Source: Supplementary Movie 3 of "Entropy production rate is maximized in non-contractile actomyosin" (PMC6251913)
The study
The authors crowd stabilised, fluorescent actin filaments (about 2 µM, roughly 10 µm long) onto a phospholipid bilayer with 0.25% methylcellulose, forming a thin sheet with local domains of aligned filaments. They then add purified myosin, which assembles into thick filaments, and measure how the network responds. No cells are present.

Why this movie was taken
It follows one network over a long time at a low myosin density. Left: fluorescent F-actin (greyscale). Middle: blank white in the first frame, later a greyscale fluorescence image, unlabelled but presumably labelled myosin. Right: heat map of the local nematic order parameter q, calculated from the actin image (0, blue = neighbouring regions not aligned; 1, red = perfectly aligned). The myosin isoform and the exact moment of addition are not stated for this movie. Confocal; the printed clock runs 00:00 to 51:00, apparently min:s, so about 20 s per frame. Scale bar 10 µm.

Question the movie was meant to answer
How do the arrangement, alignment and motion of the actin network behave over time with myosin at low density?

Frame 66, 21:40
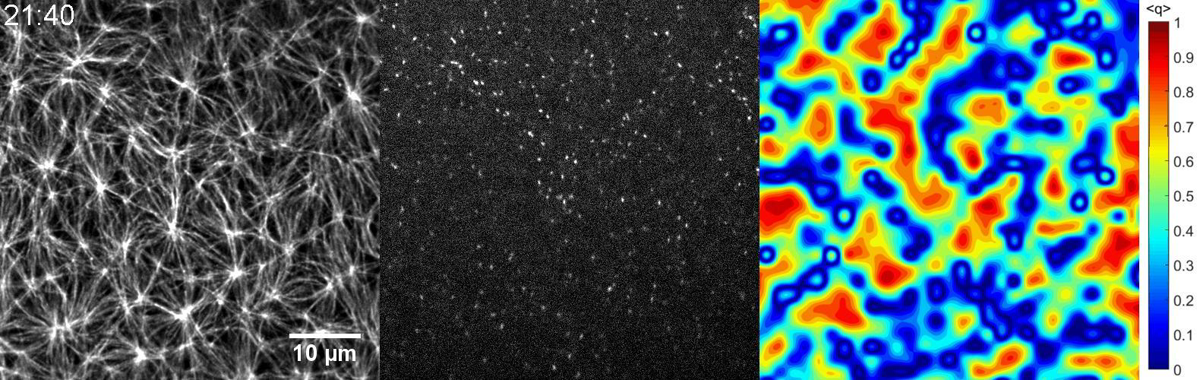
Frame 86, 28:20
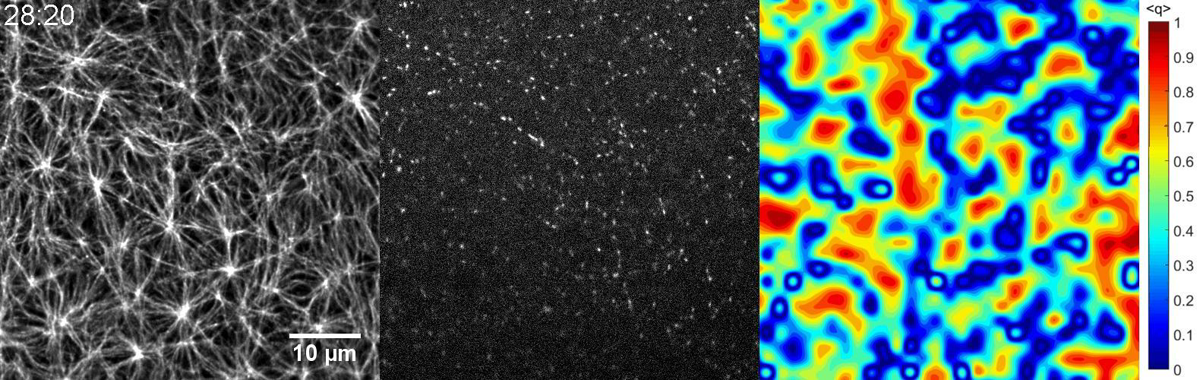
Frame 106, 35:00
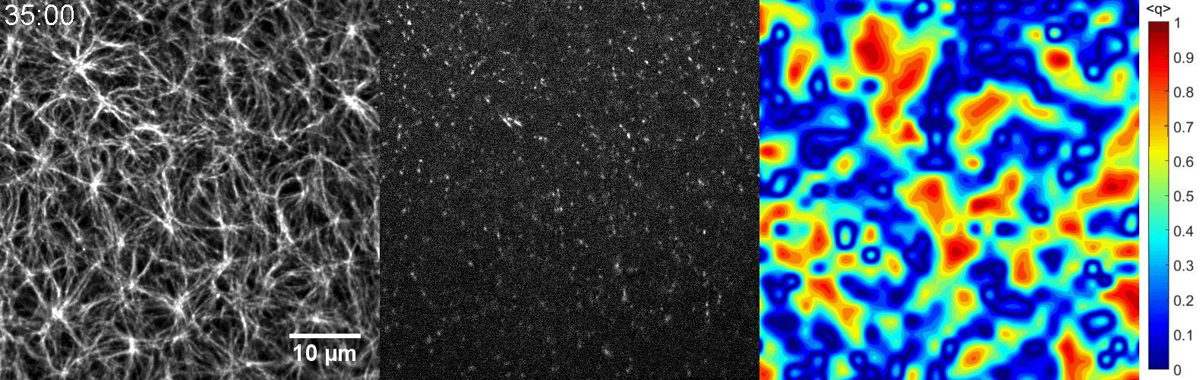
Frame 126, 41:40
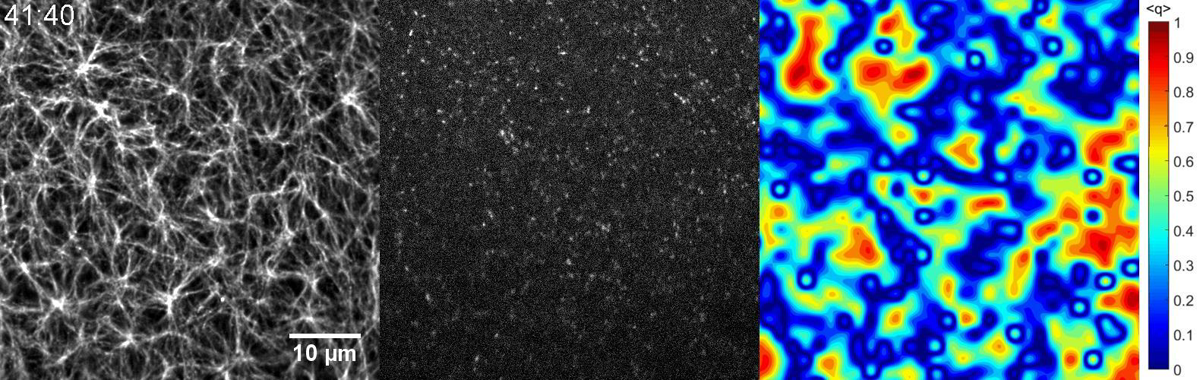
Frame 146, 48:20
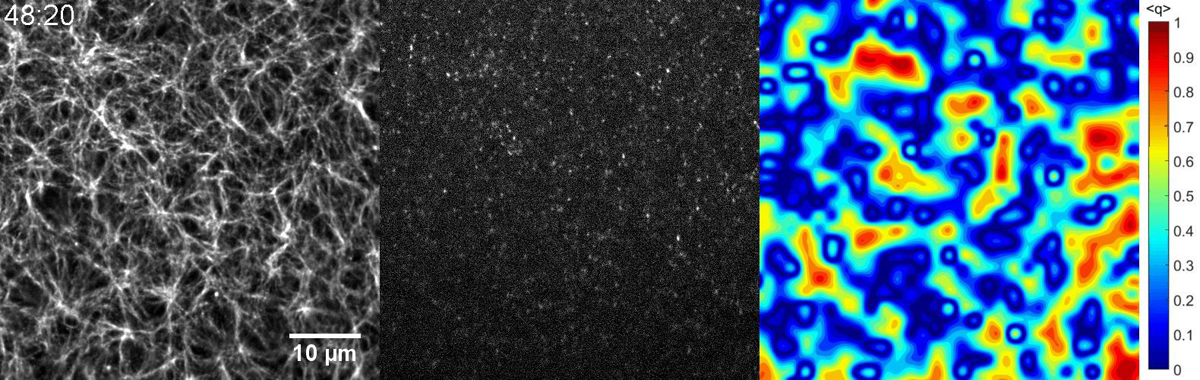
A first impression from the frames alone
A myosin row closes up from both ends onto a point between asters, then breaks up beside an actin gap. Seen: from about 24:00 presumed myosin puncta line up, and both ends creep inward at a few tenths of a µm per minute. The row shortens from about 13 µm to 2-3 µm by 35:00. The aster at its upper-left end keeps its place along the line, while actin at the far end moves in by 2-3 µm. The cluster then breaks into dimmer puncta and an actin-poor gap opens beside it. Known: bipolar thick filaments slide oppositely oriented filaments and walk toward barbed ends. Inference: this may be one self-assembled contractile unit that forms, shortens and fails inside a sheet that otherwise only creeps. The speed is far below that of a freely walking motor, so the motors are probably loaded, stalled or carried with actin.

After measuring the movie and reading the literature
One myosin row converges from both sides
In one place in one movie of a purified actin sheet that does not contract overall, myosin spots along a tightening actin strand closed in from both ends onto a point between two actin stars over about ten minutes, then slowly scattered.

This rests on one event in one movie. The tests that would settle its cause (motor inhibition, barbed-end labels, sparse actin labels) are not in the files, and the one other movie with visible myosin, Movie 7, shows no excess of convergence.

At low myosin density this sheet is presented as stable. Inside it, one strand behaves differently. Along a line from an upper-left aster to a junction about 12 µm away, myosin spots were almost still until frame 75. Actin between the ends then drew into a straight strand and the spots closed in. Of eight tracks in frames 82-103, all moved inward and seven exceeded 0.1 µm/min, reaching 0.37 from the left and 0.44 from the right. A spot farther along the line stayed still, which rules out drift. The row shrank from 13 µm at frame 76 to about 2 µm at frame 109. Sites dropping out from the ends would not leave continuous tracks.

The actin ends differ. The aster hardly moved; the junction was pulled in about 3 µm. Right-hand myosin roughly matched the junction and was probably carried, though PIV reads the actin there as slower. Two of four left-hand tracks passed the nearly still aster at about 0.3 µm/min. I infer an active contraction of this strand. Motors walking to barbed ends is a guess, and a pull from beyond the junction is not excluded.

The reader's ending is overstated. Myosin at the point faded slowly until after frame 130 while the field also dimmed. The neighbouring gap was of ordinary size, and a strand still spanned aster to junction when it opened.

Evidence on rarity is mixed. The hand-placed row outscores 2,500 grid lines, but another line reached 0.139 and the best divergence 0.127. A track-slope test put it only in the top 4% by slope and 12% by correlation. An earlier tracker over a longer window found only 16 of 26 tracks inward.

The text I read does not describe the event; Figs. 2 and 5 do not show it. Figs. 1, 3 and 4 and the supplementary images were not opened before calls ran out; Supplementary Fig. 4 could show this network. Myosin-driven shortening in this assay is known (PMC5007339), and intra-bundle contraction is reported in an abstract I did not open further (PMC7846802). What is left is a single, unperturbed case of local axial contraction in a globally stable sheet.

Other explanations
1. Fixed landing sites lost from the ends: rejected by continuous inward tracks. <3%.

2. Drift or passive carriage of the whole row: rejected, as the two sides move oppositely and the +8 µm spot is still. <5% alone; passive carriage on the right is likely part of the event.

3. Contraction driven elsewhere, for example at or beyond the right junction, with myosin a passenger. For: right myosin and junction share a speed. Against: two left tracks pass a nearly still aster the other way. About 15-20%; not excluded.

4. Chance alignment chosen by eye. For: other line at 0.139, best divergence 0.127; 4th and 12th percentile ranks; 16 of 26 tracks inward; one event. Against: onset from rest, coordinated fan, junction pull-in. About 10%.

5. Methylcellulose bundling zips the strand. Explains straightening, not opposed axial tracks. About 5% alone; plausible helper.

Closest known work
PMC5007339, Linsmeier 2016 (opened at passages), nearest opened besides the source: same assay and group; contraction is cooperative above 0.56 myosin filaments/µm² and low-strain below. Same kind: myosin-driven shortening of disordered actin. Differs: light-activated areas, not one spontaneous strand. Here about 340 detections per frame give about 0.13/µm². Left as new after it: one opposed, interior-converging row in a globally stable sheet.

PMC6251913 (source, opened): see above; no such row described.

PMC7846802, intra-bundle contractions (abstract only, a check, not opened): close in kind; actin turnover and tethering differ. It may narrow the novelty further.

PMC7175421, myosin II filaments by iSCAT (title and abstract opening, a check, not opened): may contain similar motion; not checked.

PMC3388086 (abstract opening) and PMC6615854 (abstract opening), not opened: bundle contraction with crosslinkers; simulated bundles.

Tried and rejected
Track-slope null: gives weaker support (4th and 12th percentile); merging puncta break its tracks, but it is reported as evidence against rarity. Actin PIV: noisy, and reads the right-hand actin slower than the landmark does. Codec freezing as cause of sudden actin-kymograph steps: no frozen 4x4 blocks; the strand shifts sideways through the narrow strip. Special actin gap: rejected, ordinary size. Sudden cluster break-up: rejected; the narrow strip exaggerates the loss (a check against).

